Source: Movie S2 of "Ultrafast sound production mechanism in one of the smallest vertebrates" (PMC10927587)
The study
The authors ask how males of Danionella cerebrum, a transparent fish 10-12 mm long, make their sounds, which are short pulses repeated in bursts. They use high-speed video with sound recording, micro-CT, staining and gene expression.

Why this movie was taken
It is part of the first search for body movements that go with the sound. Groups of 3 to 4 adult fish, including at least one male, swam freely in a small clear tank (9 × 6 × 2 cm) with a hydrophone behind a mesh; detected sounds triggered the camera. A vocalizing male is lit from above with infrared light and filmed from below through a mirror. The image is plain greyscale with no fluorescent marker. The swim bladder has separate anterior and posterior chambers. Below the image is a sound trace on an axis in ms; the line at 0 appears to mark the current moment, with the trace scrolling left, but this is not stated. Recorded at 8,000 frames per second, played 100 times slower; the file may not keep every recorded frame. A title card comes first. No scale bar.

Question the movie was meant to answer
Does any part of the body visibly move or change shape when the fish makes a sound pulse, and if so where, and when relative to the sound trace?

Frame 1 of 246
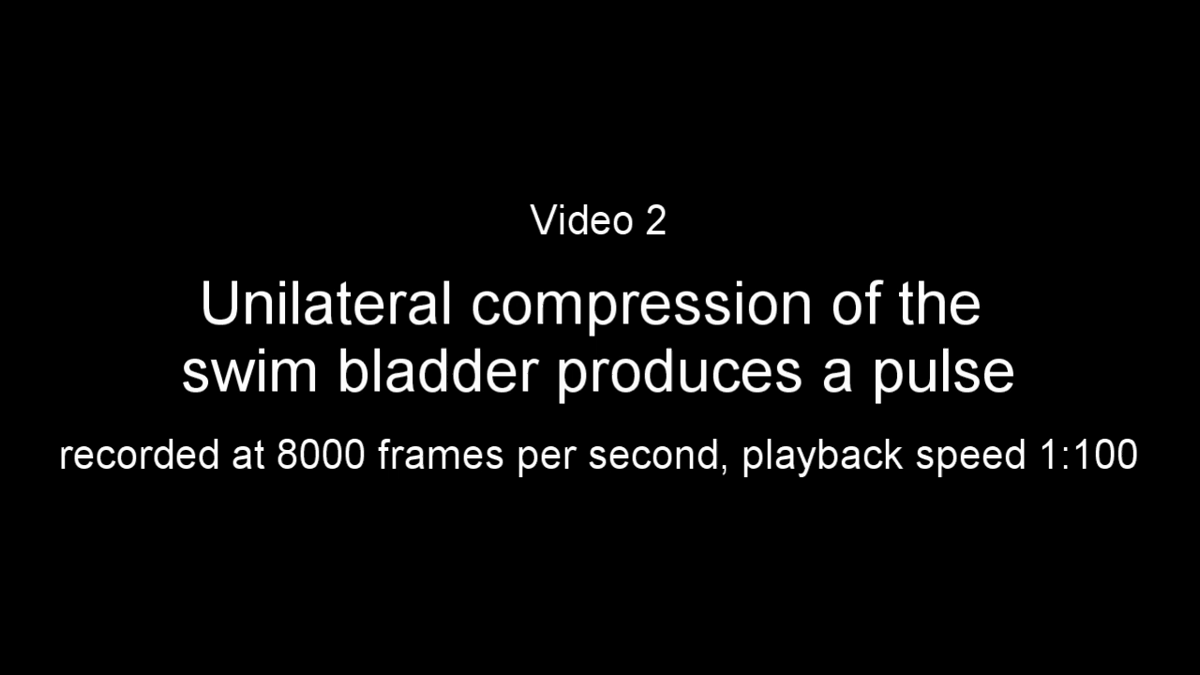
The system is the sound-producing apparatus of a male *Danionella cerebrum*, a fish whose transparent body lets its internal organs be watched while it calls. Its gas-filled swim bladder has an anterior and a posterior chamber. Gas is far more compressible than the surrounding tissue and water, so a quick push on the bladder wall changes its volume, and the wall's movement radiates pressure into the water. In other sound-producing fishes, fast sonic muscles drive the bladder directly or through ribs or tendons, contracting on both sides together or in alternation (PMC8126449). In *Danionella* males, anatomy already points to a drumming muscle that inserts on an enlarged fifth rib, and a cartilage thought to strike the anterior chamber like a drumstick (PMC8460714). Some fishes instead rub or snap skeletal parts, so movement of jaws, fins or pectoral girdle is an alternative here.

The experiment asks which part moves and whether it moves before, during or after the pulse. The camera recorded every 0.125 ms, enough to resolve millisecond-scale movement, although this file may keep fewer frames; the view from below allows left and right flanks to be compared.

The fish's state is not yet visible, because this frame is only the title card. It announces one-sided compression of the swim bladder as the source of the pulse. That is the authors' conclusion, to be tested against an indentation on one flank and its timing on the sound trace.

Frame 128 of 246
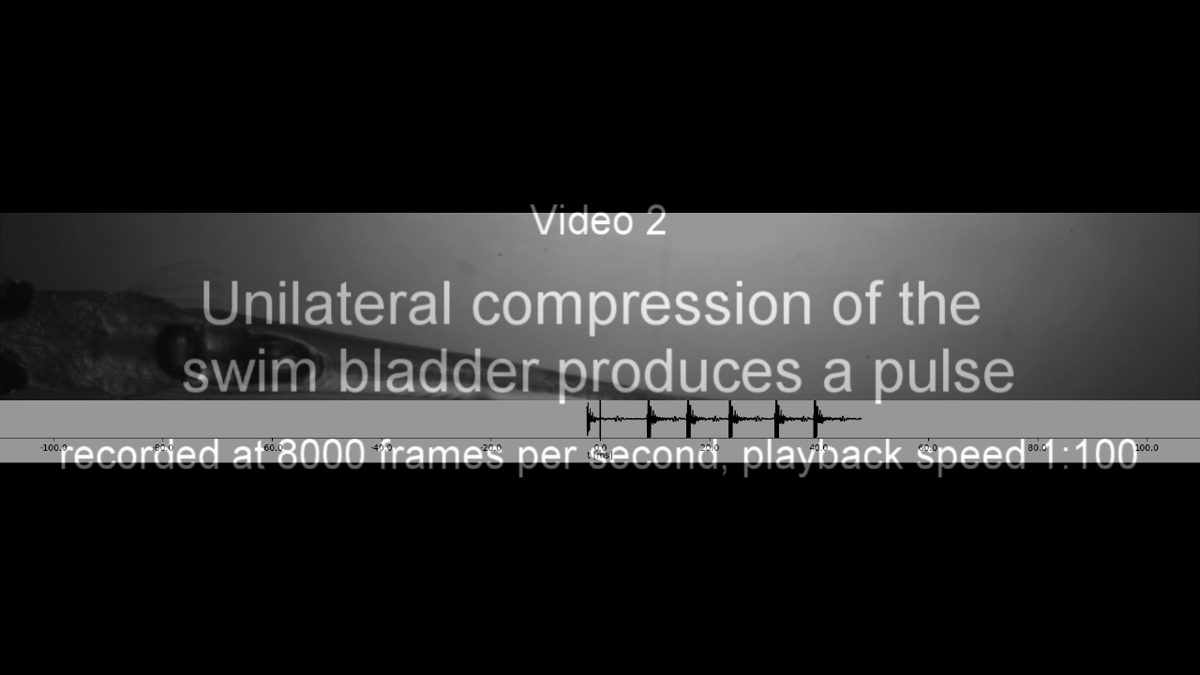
The male is already in a burst, and the bladder is being squeezed: the trace shows six abrupt pulses, one just over 2 ms past and five to come. The first gap is 11 ms and later ones 7.1 to 8.4 ms, about 120 per second over the burst. Each pulse starts sharply and decays within milliseconds, as a suddenly pushed gas chamber would, although echoes in the small tank probably add to the tail. *D. cerebrum* calls are reported at 60 and 120 Hz (PMC8460714), and the authors' companion movies assign 120 Hz to alternating sides and 60 Hz to one side repeating; this movie has yet to show which.

Both gas chambers lie in the trunk, ahead of the tapering tail. The first pulse crossed zero just as the fish began to appear behind the fading title, so the start of its movement is hidden. Already, though, a patch of the anterior chamber's side wall toward the head is faintly seen pressed inward, on the flank opposite the visible pectoral fin. That is what one-sided compression predicts, but without an uncompressed view it is only a first hint. File frames are 0.4 ms apart, so faster movement cannot be followed.

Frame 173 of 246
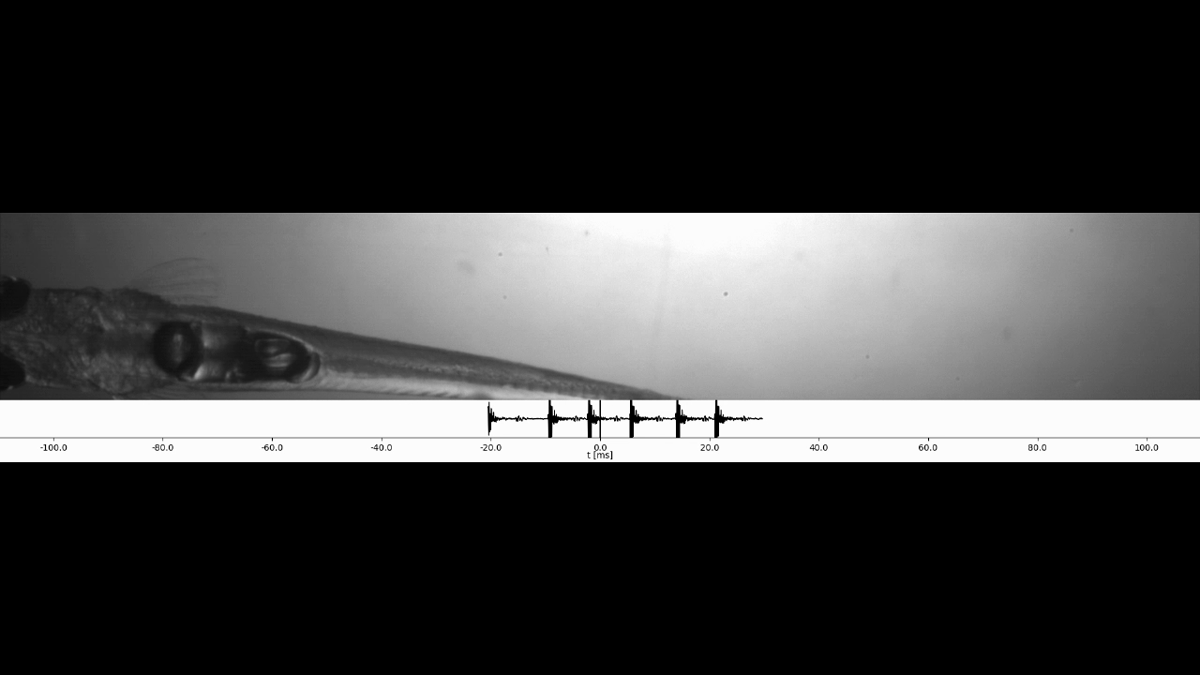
The male compresses the anterior swim bladder chamber from one side at a time, and the side switches with each pulse. The wall on the flank opposite the visible pectoral fin springs back about 5 ms after the first pulse. At the second pulse the wall on the fin's own flank is pushed in, the body outline beside it sinking too, and it stays in for about 4.5 ms before recovering. At the third pulse the opposite flank is pushed in again, and it is still pressed now, 2 ms after the pulse. Each push lies on the side of the anterior chamber toward the head and shifts its edge by roughly a tenth of the chamber's width, while the other flank stays put.

Each push starts within one file frame (0.4 ms) of the sound, so movement and pulse are effectively simultaneous here. It takes about a millisecond to reach most of its depth, as expected of a very fast muscle acting through something stiff. The fifth rib and drumming cartilage are the likely parts, since males carry them beside this chamber (PMC8460714), but I cannot identify them here.

The posterior chamber keeps its shape, trunk and tail stay straight, and the visible pectoral fin makes no stroke, so swimming and fin movements are unlikely sources. The jaws are out of view.

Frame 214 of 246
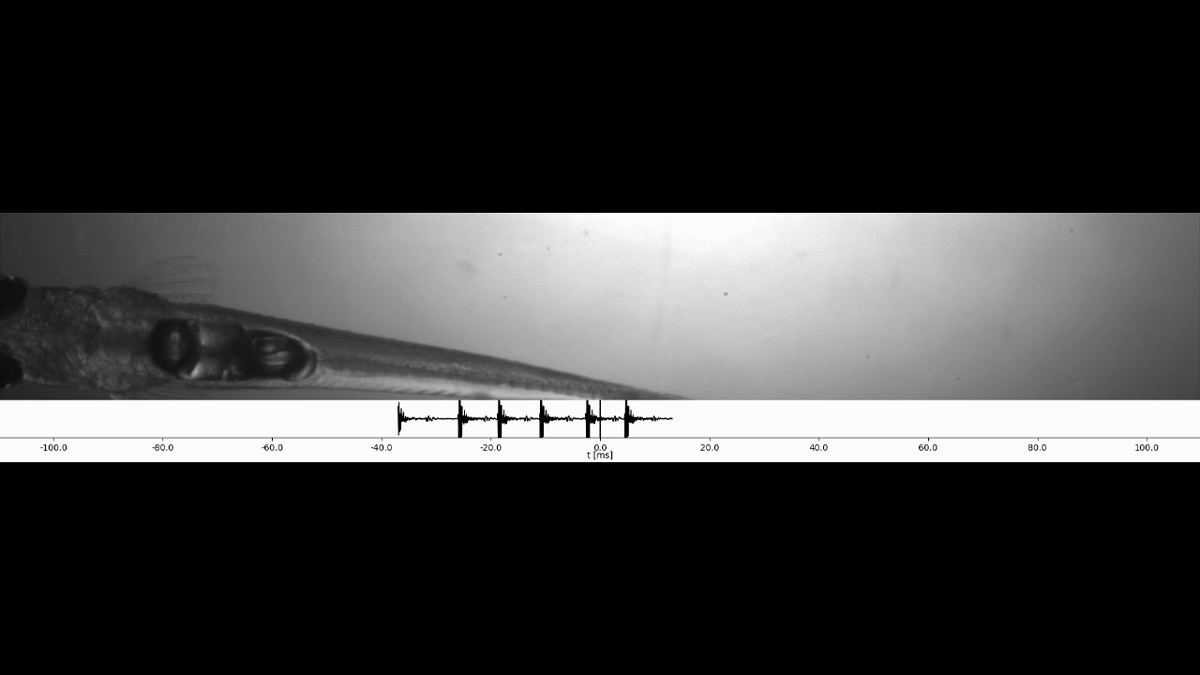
The male goes on alternating: the opposite flank releases about 4.5 ms after the third pulse, the fin-side wall is pushed in for the fourth pulse and let go 4.5 ms later, and the opposite wall is pushed in again for the fifth. It is still pressed now, just under 3 ms after that pulse. Each push recovers fully before the next begins on the other side, so the anterior chamber is never squeezed from both sides and deformation does not accumulate. The two sides' muscles thus appear to be driven in strict turn, giving each about 15 to 18 ms per cycle, close to 60 pushes per second per side. The straight trunk, with only slight forward drift, and the still pectoral fin again argue against swimming strokes as the source.

The trace adds a clue: a small second ripple follows each pulse by about 5 ms. It begins within about 0.3 ms of the moment the wall springs back, and after the first pulse, whose push was held longest, the ripple also came latest. A fixed tank echo or resonance should not shift with the holding time. The ripple is therefore most likely the sound of the release: pushing in makes the loud pulse, and springing back makes a much weaker one.

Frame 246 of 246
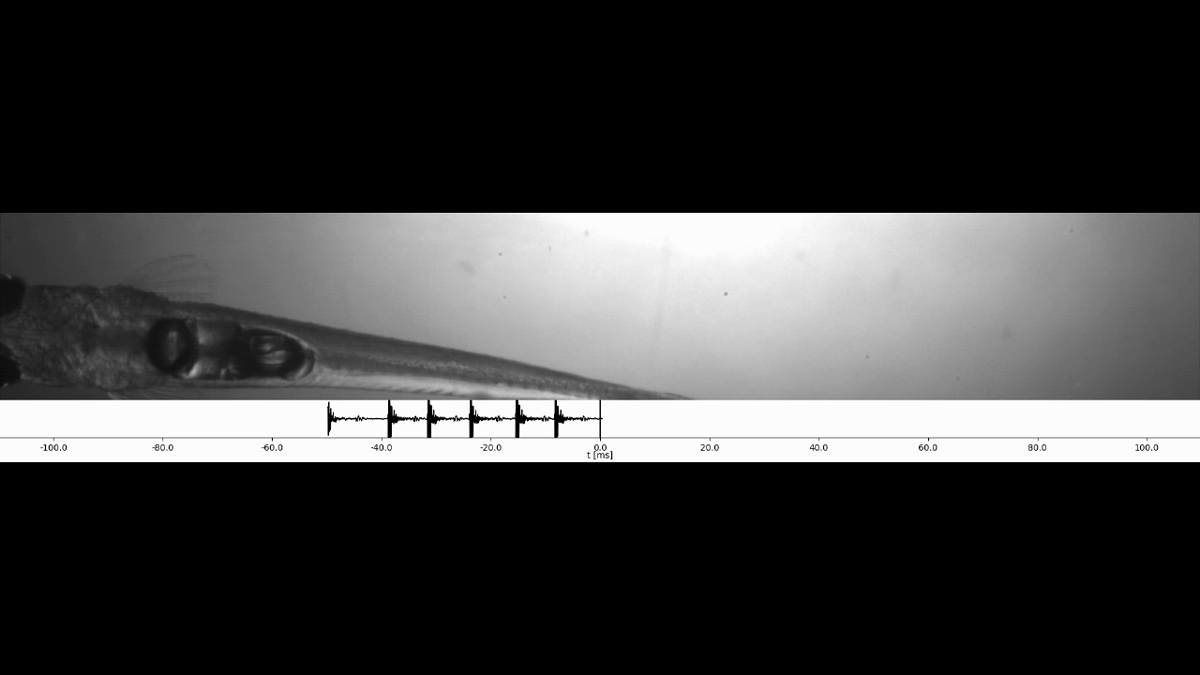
The male completes the visible burst with one more alternation. The opposite flank springs back about 4.5 ms after the fifth pulse; the fin-side wall is pushed in as the sixth pulse crosses zero and recovers about 4.6 ms later, the small ripple following that release as before. Across all six pulses the order is opposite, fin, opposite, fin, opposite, fin, without a repeat or a skipped turn. No further pulse is recorded in the 8 ms before the trace ends. The last five pulses average 7.6 ms apart, so the usual time for another has just elapsed. He may have stopped, but a longer pause cannot be excluded.

The anterior chamber is now back at rest on both sides, and neither flank is pushed in, which fits the absence of sound. The posterior chamber, trunk, tail and pectoral fin show no matching movement.

One-sided compression at each pulse, with the sides taking turns, is thus directly visible. What pushes the wall is not: a sonic muscle working through a rib and cartilage is the probable drive, known from the anatomy of males rather than from these frames.

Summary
A male *Danionella cerebrum* calls by squeezing the anterior swim bladder chamber from one side, then the other. The recorded 50 ms (file frames 0.4 ms apart) contains six pulses, with gaps of about 11, 7, 8, 8.5 and 7 ms: about 120 per second overall, 130 for the last five. At each pulse a patch of the chamber's side wall, toward the head, moves in by roughly a tenth of the chamber's width, stays in for 4.3 to 5.1 ms and springs back. The other flank stays put, as do the posterior chamber, trunk, tail and visible pectoral fin. Because the trace begins at the first pulse and stops soon after the last, the real burst may be longer.

In males of this species a drumming muscle inserts on an enlarged fifth rib, with a cartilage at the anterior chamber (PMC8460714). Those parts cannot be identified here, so that mechanism is known from elsewhere.

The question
Yes: the side wall of the anterior chamber moves with every pulse, on one flank at a time. The flank opposite the visible pectoral fin is pushed in at pulses 1, 3 and 5, the fin's flank at pulses 2, 4 and 6. For pulses 2 to 6 the push starts within one file frame (0.4 ms) of the sound, so which leads cannot be settled; the start of the first is hidden by the title. Frames 173 and 214 look alike because both catch the same flank pressed in; frame 246 shows the chamber at rest. The movie supports the title's claim and adds alternation. Which flank is anatomically left is uncertain in this mirror view.

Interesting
1. The weak ripple about 5 ms after each pulse begins within about 0.3 ms of the wall's return, and came latest after the first push, which was held longest. It is probably the sound of release. The return is also fast, so it is unclear why it is so much quieter; pushing in may involve a sharper strike by the cartilage. I am fairly sure of the timing, not of the reason. Test: use every recorded frame with unclipped sound.

2. Each side fires every 15 to 18 ms, about 60 per second, and the pushes never overlap. The 120 Hz call may interleave two 60 Hz rhythms, one per side; the authors' companion movie shows a 60 Hz call from one side alone. Alternation is clear here; its nervous control is a guess. Test: record both sonic muscles, then silence one.

3. The first pulse looks smaller, its push is held longest and the longest gap follows, although the wall seems to move in about as far as later. The first muscle cycle may be slower. Low confidence: the recording starts there and may cut the pulse. Test: many bursts with a longer lead-in.

